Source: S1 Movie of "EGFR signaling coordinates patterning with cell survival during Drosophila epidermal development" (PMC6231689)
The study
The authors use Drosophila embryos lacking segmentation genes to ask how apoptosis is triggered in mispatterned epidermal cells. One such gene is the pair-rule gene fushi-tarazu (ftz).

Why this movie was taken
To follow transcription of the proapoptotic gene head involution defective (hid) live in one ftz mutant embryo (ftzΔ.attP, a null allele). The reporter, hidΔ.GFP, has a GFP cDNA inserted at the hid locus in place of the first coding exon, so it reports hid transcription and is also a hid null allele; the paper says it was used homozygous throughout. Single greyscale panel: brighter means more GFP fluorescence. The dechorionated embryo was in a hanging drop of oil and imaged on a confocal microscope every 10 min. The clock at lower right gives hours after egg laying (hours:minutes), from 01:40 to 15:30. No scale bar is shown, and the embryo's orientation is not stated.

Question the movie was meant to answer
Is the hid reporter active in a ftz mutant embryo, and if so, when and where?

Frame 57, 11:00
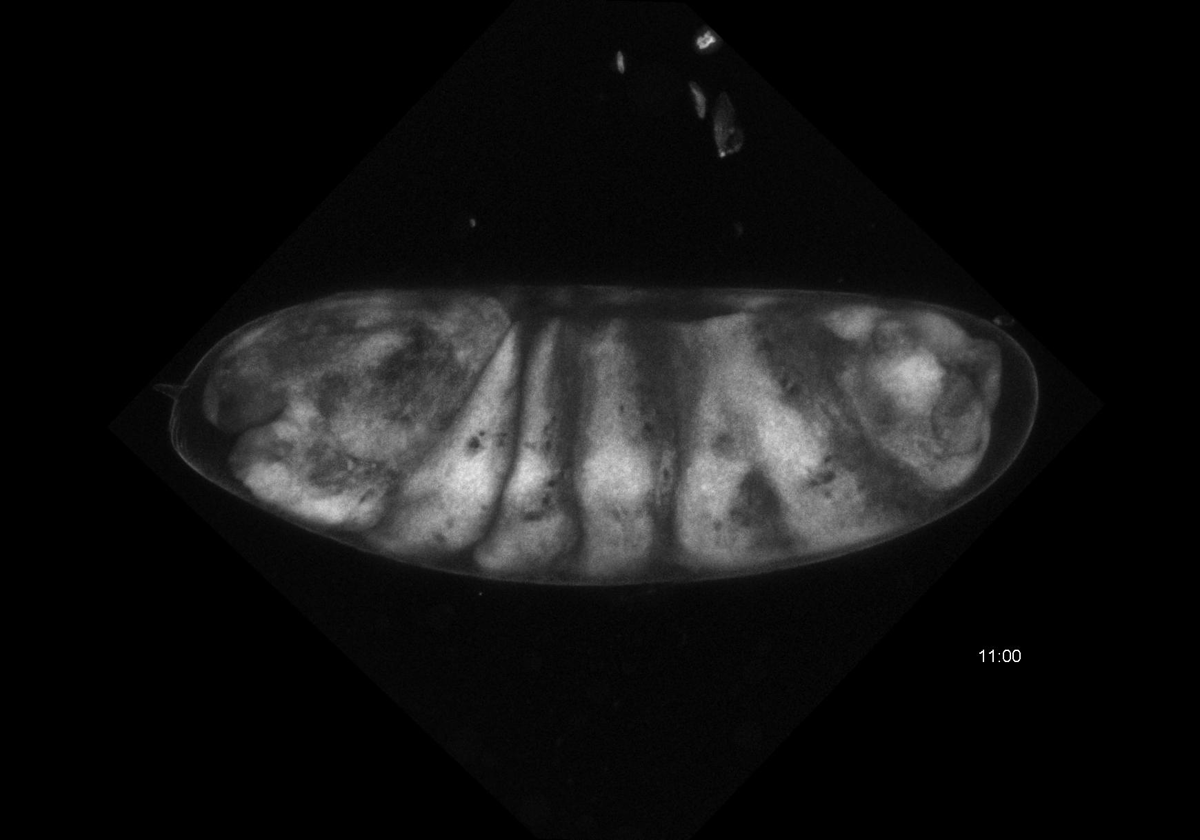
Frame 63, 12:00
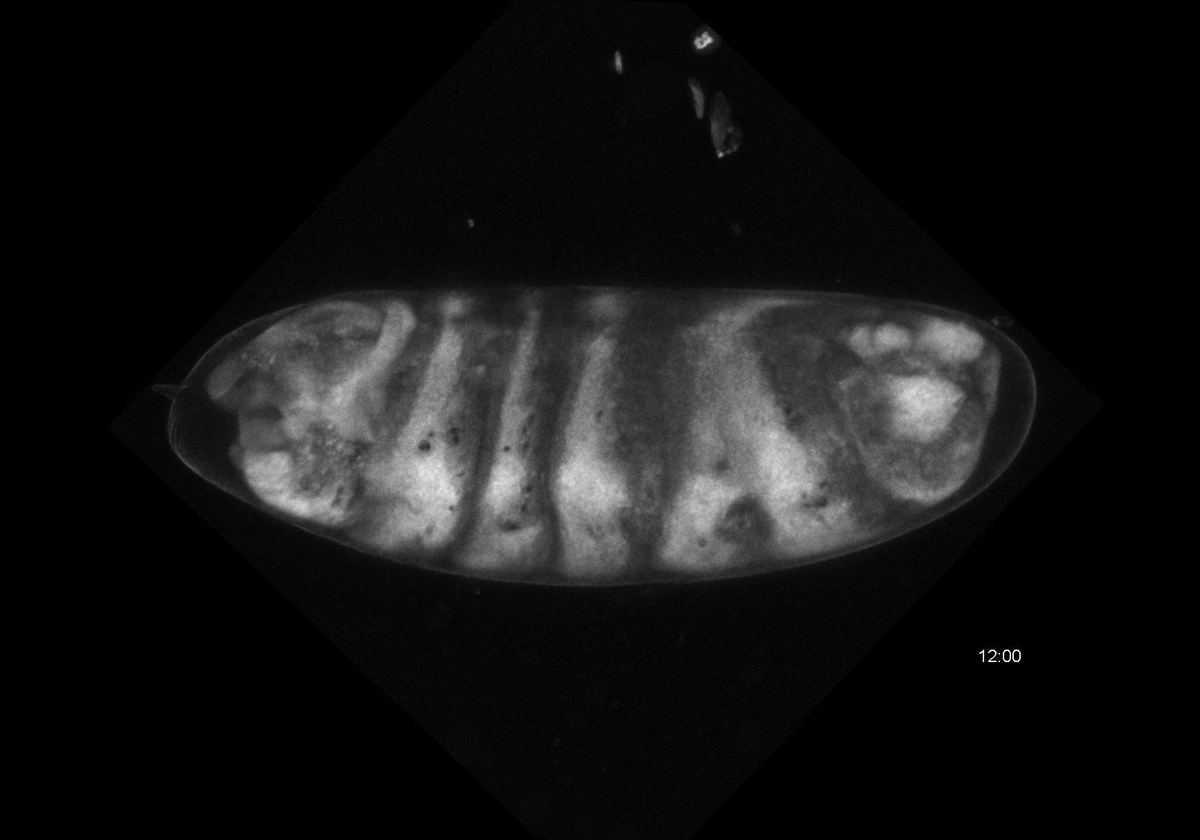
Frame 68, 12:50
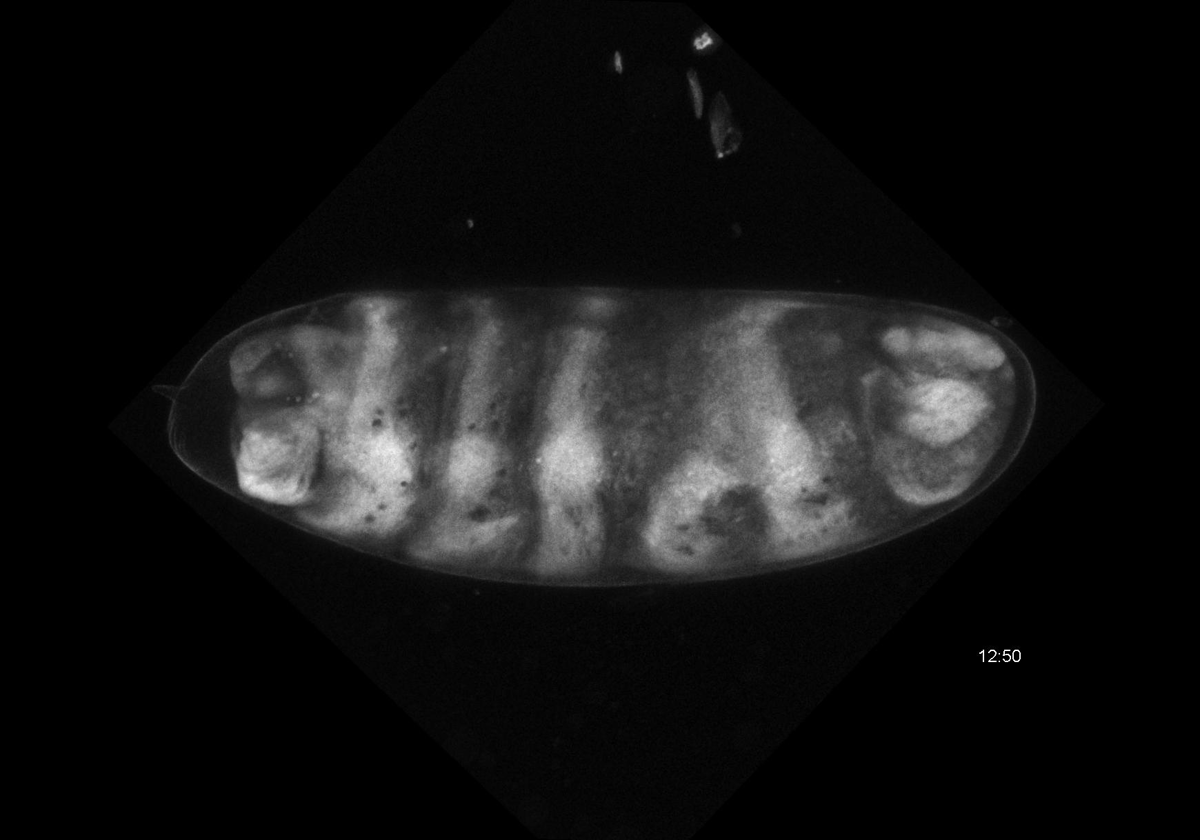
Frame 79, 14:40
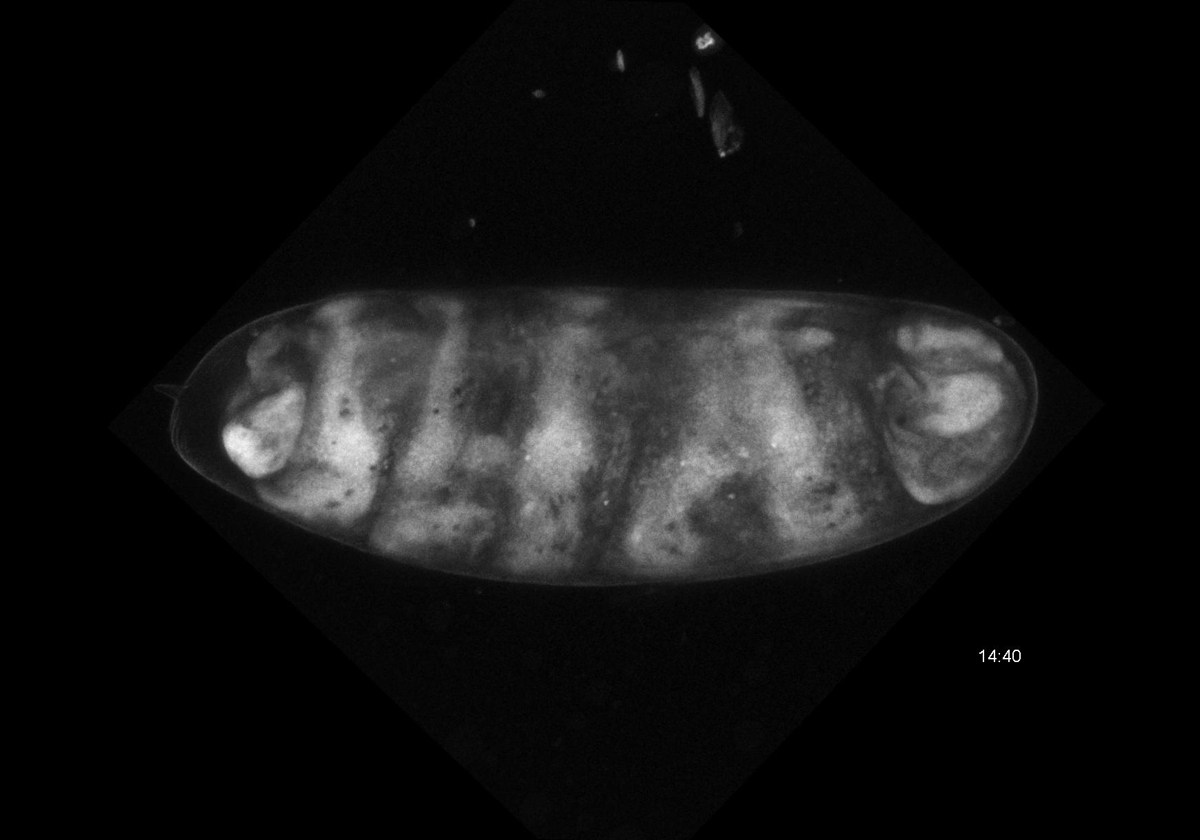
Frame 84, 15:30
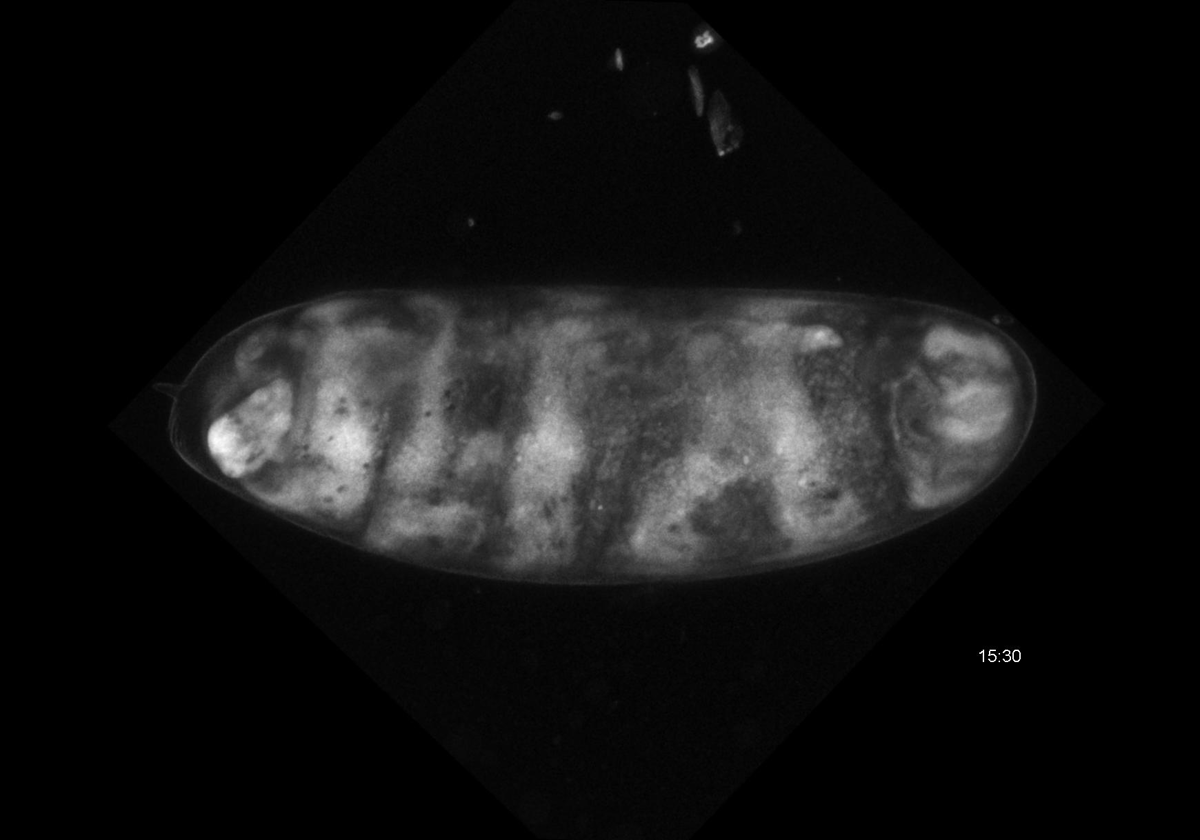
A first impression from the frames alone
A rounded reporter-positive patch appears late inside a formerly hid-low gap. Seen: from about 13:10 a compact patch becomes distinct just behind the second band's lateral peak and nearly bridges to the third band. It persists to 15:30 while the second band's own peak softens. No equally clear patch appears in the other gaps. Inference: a late, local round of hid activation, spread or rearrangement of hid-positive cells out of the band, or an internal tissue coming into focus. The location at the level of the lateral peak suggests that dorsoventral position could permit hid activation even between bands.

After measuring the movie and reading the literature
Late bright patch is probably a deeper organ
In the one embryo filmed, a rounded glowing patch does appear late between two bright skin bands, but a matching patch shows first in the gap in front and fades as this one appears, as if skin were sliding over something glowing beneath, so it is weak evidence for new switching-on of the death gene hid in the skin.

What cannot be tested comes first: there is one embryo, one movie and one event, with no depth information, and band 2 hides the crossing proposed below.

In ftz mutants hid rises in broad epidermal bands, and the gaps stay dim where EGFR signalling persists. The first reader saw a bright patch form late between trunk bands 2 and 3, and suggested that lateral cells might switch on hid even in a gap.

The patch is real. It emerges as a shoulder at about 13:00, is separate by about 13:30 and lasts to 15:30. Its excess over the more dorsal part of the same gap climbs from 9-15 grey levels to 68, while the gap behind band 3 stays near zero.

It is not alone. Two of three gaps measured show a patch. At 12:20-12:50 one with a sharp upper edge sits in front of band 2. Its excess peaks at 49 and falls to 25 by 13:00, just as the patch behind band 2 rises at the same height.

Motion also separates patch from skin. At frames 66-69, five of five epidermal dots move dorsally 5-10 pixels while the first patch's edge moves 2 pixels ventrally. At frames 70-74 the later patch's rear edge moves 3 pixels forward, against 16 for two band 2 dots and 7 for band 3. Not every measurement agrees: at frames 65-66 edge and dots move together, over frames 69-74 the patch moves almost as band 3 does, and it shares later dorsal jumps.

The simplest reading, at about 65%, is one bright object under the skin, exposed first in front of band 2 and then behind it. Stacks were typically eight planes 1.8 micrometres apart, so a projection could include it; that the movie is a projection is inferred. The organ is unknown. The salivary gland is in place by this stage, but Fork head represses hid there, and a ring-like outline did not beat controls. Unfolding of a stretched groove is the main rival. New hid transcription would need two coincident events and is unlikely, but not excluded.

The paper neither mentions nor plots the patch. All its main and supplementary figures were viewed; its fixed images of this genotype end at stage 13. The claim that dorsoventral position permits hid between bands is not supported; depth sections would settle it.

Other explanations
1. Unfolding of the band 2-3 groove or stretching of band 2's posterior flank (about 17%). For: the gap widens as band 2 moves 57 px; at f69-71 the patch is continuous with band 2's peak; its right edge moves nearly with band 3 over f69-74. Against: only one dorsoventral level brightens, and it does not explain the gap 1-2 patch.
2. New local hid activation in gap epidermis (about 12%). For: epidermis behind the band 2 dots is dark at f64-67 and bright from f72. Against: the gap 1-2 patch must then be a separate event that fades as this one starts; GFP is not expected to halve in 20 min, though band-flank contamination limits that number.
3. Hid-positive cells migrating out of the band (about 5%). For: band 2's peak dims as the patch separates. Against: no cells are resolved, and loss of overlap with an underlying patch would also dim band 2.
4. Display, drift or saturation artefact (about 1%). The vitelline outline stays in place by eye, band peaks are unsaturated and gap 3-4 does not change. The automatic outline measure in a check was unreliable.

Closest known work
Nearest: PMC6231689 (opened), same reporter and genotype. Same: bands and dim gaps, to stage 13. Different: no late gap patch, and no internal-organ GFP discussed. What is left as new is only a description of two successive patches in one embryo, most likely an overlay.
PMC3116861 (opened, targeted passages): Fork head keeps salivary gland cells alive by repressing reaper and hid. It does not show hid-GFP there and, if anything, predicts low hid in the gland.
PMC3711039 (opened, targeted passages): the salivary gland migrates posteriorly in stages 13-14 and migration is complete by stage 15; it does not address hid.
Searches for hid reporters in embryonic organs or late epidermis found no matching report.

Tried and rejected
An earlier statement that the later patch shows no forward drift was too strong: its right edge moves -9.7 px over f69-74 and then returns. Correlating consecutive step profiles: band 2's own peak dominated, so uninformative. Automatic vitelline outline: jumped between features. A ring with a darker centre at f72 suggested a lumen, but ring scores were not consistently above control regions, so it is not used. The first dot tracker lost the dot after f78; only f60-78 is relied on, and template matching agrees for f65-78. Fixed-box brightness before f72 is confounded by band 2 passing through.

